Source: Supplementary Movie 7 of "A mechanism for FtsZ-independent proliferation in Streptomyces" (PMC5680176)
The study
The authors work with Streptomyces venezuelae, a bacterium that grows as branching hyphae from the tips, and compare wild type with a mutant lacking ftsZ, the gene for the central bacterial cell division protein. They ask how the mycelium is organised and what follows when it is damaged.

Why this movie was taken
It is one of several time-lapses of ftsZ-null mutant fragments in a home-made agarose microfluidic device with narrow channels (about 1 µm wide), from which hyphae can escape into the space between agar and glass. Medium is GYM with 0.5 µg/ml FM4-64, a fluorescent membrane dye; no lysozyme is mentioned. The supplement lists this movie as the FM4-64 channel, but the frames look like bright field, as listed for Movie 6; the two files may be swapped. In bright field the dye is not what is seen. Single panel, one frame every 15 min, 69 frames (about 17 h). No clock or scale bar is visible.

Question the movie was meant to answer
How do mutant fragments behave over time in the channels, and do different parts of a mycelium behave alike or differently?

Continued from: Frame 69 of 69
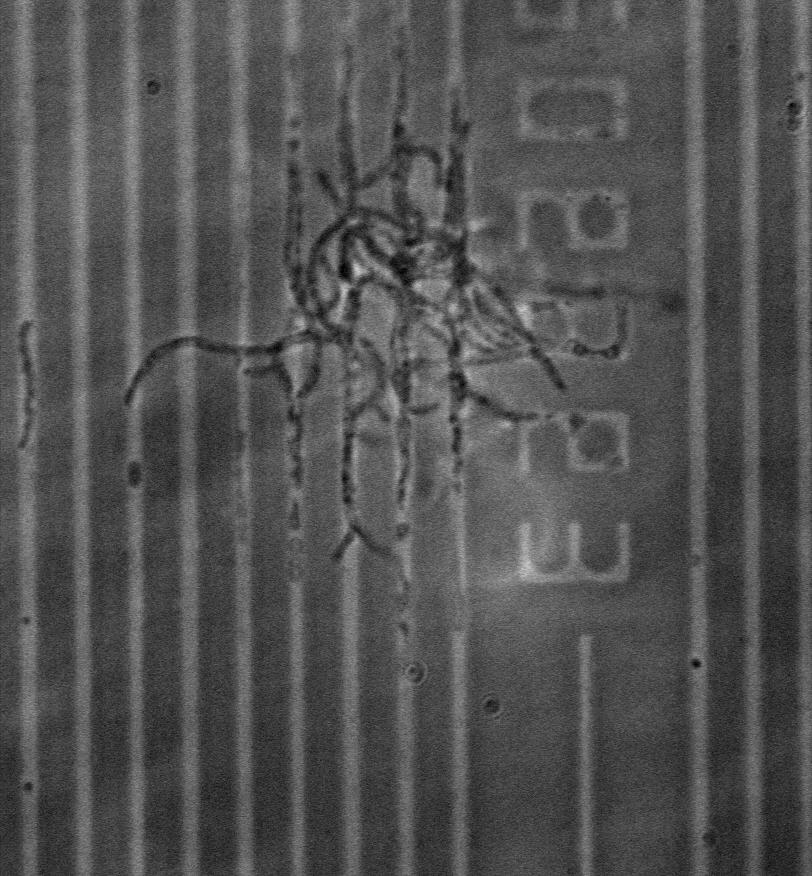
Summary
Streptomyces hyphae grow by adding wall at their tips and make branches by setting up new tips. Without FtsZ they lack regular cross-walls, so long stretches can share cytoplasm and turgor. Of the two fragments, the thin, faint one never grew. The dense, hooked one extended from both ends at about 0.5 µm/h, then split its tips at about 2.75 h (hook) and 3.5 h (lower arm). From about 7.25 h arms also arose from older wall, and by 12.25 h leading tips reached roughly 3.5-4 µm/h in a dense network. Between about 12.25 and 12.5 h all the clearly focused tips stopped and the mycelium shortened by about 4%, most likely elastic recoil after turgor loss. An FM4-64 recording of the same field, filed as another movie, shows a dye surge in that same interval and stained material beyond the tips by 13.25 h. In bright field the hyphae faded slightly from about 13.5 h and fast from about 14.5 h, becoming granular and releasing visible bodies at some tips. By 17 h most were ghosts and none had regrown, so the mycelium was very probably dead.

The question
The movie answers partly. Separate fragments behaved differently: one grew and one stayed inert throughout (frames 1-69). Within the growing mycelium, parts behaved alike in growth and arrest: many tips extended together, though not in step (frames 15-50), all clearly focused tips recoiled within one 15-min interval (frames 50-51), and no arm restarted (frames 51-69). Parts differed in when their membranes failed: the dye shows the core and several arms breaking up within about an hour, while the sideward leader kept a smooth outline until it burst at its tip near 14.75 h (frame 60). This fits one shared pressure with, at most, partial internal barriers. A second mutant mycelium, apparently in the same run, collapsed about 1.5 h earlier, so one device-wide shock is unlikely. The breach itself is not seen, and cumulative light or dye stress is not excluded. In a septate mycelium filmed elsewhere in the paper, one hyphal stretch filled with dye up to an abrupt end while hyphae beside it kept growing, as cross-walls would allow.

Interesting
Failure came in steps: recoil with a dye surge, leakage within the hour, bright-field emptying about two hours later. Short dye-filled blocks with abrupt ends lay just before the arms that stayed smooth longest. FtsZ-independent cross-membranes can block protein diffusion (PMC4909990); here such barriers may have slowed membrane damage without holding pressure. The order is firm, the barriers a guess. A cytoplasmic fluorescent protein with propidium iodide, plus laser puncture of one hypha, would test it.

Both original ends forked close to the tip soon after growth resumed, and later branches often rose at kinks or bends. Recovering polarisomes may split readily, and curved wall may retain DivIVA. The forks are clear; the mechanism is a guess. Imaging DivIVA-mCherry in mutant and wild-type fragments, with and without AfsK, would test it.

Leading tips sped up about sevenfold while tip number rose. A larger shared cytoplasm may feed each tip, or polarisomes may simply mature. The trend is firm, though rates rest on the approximate channel width. Relating tip speed to connected hyphal length, then severing a hypha by laser, would separate these ideas.

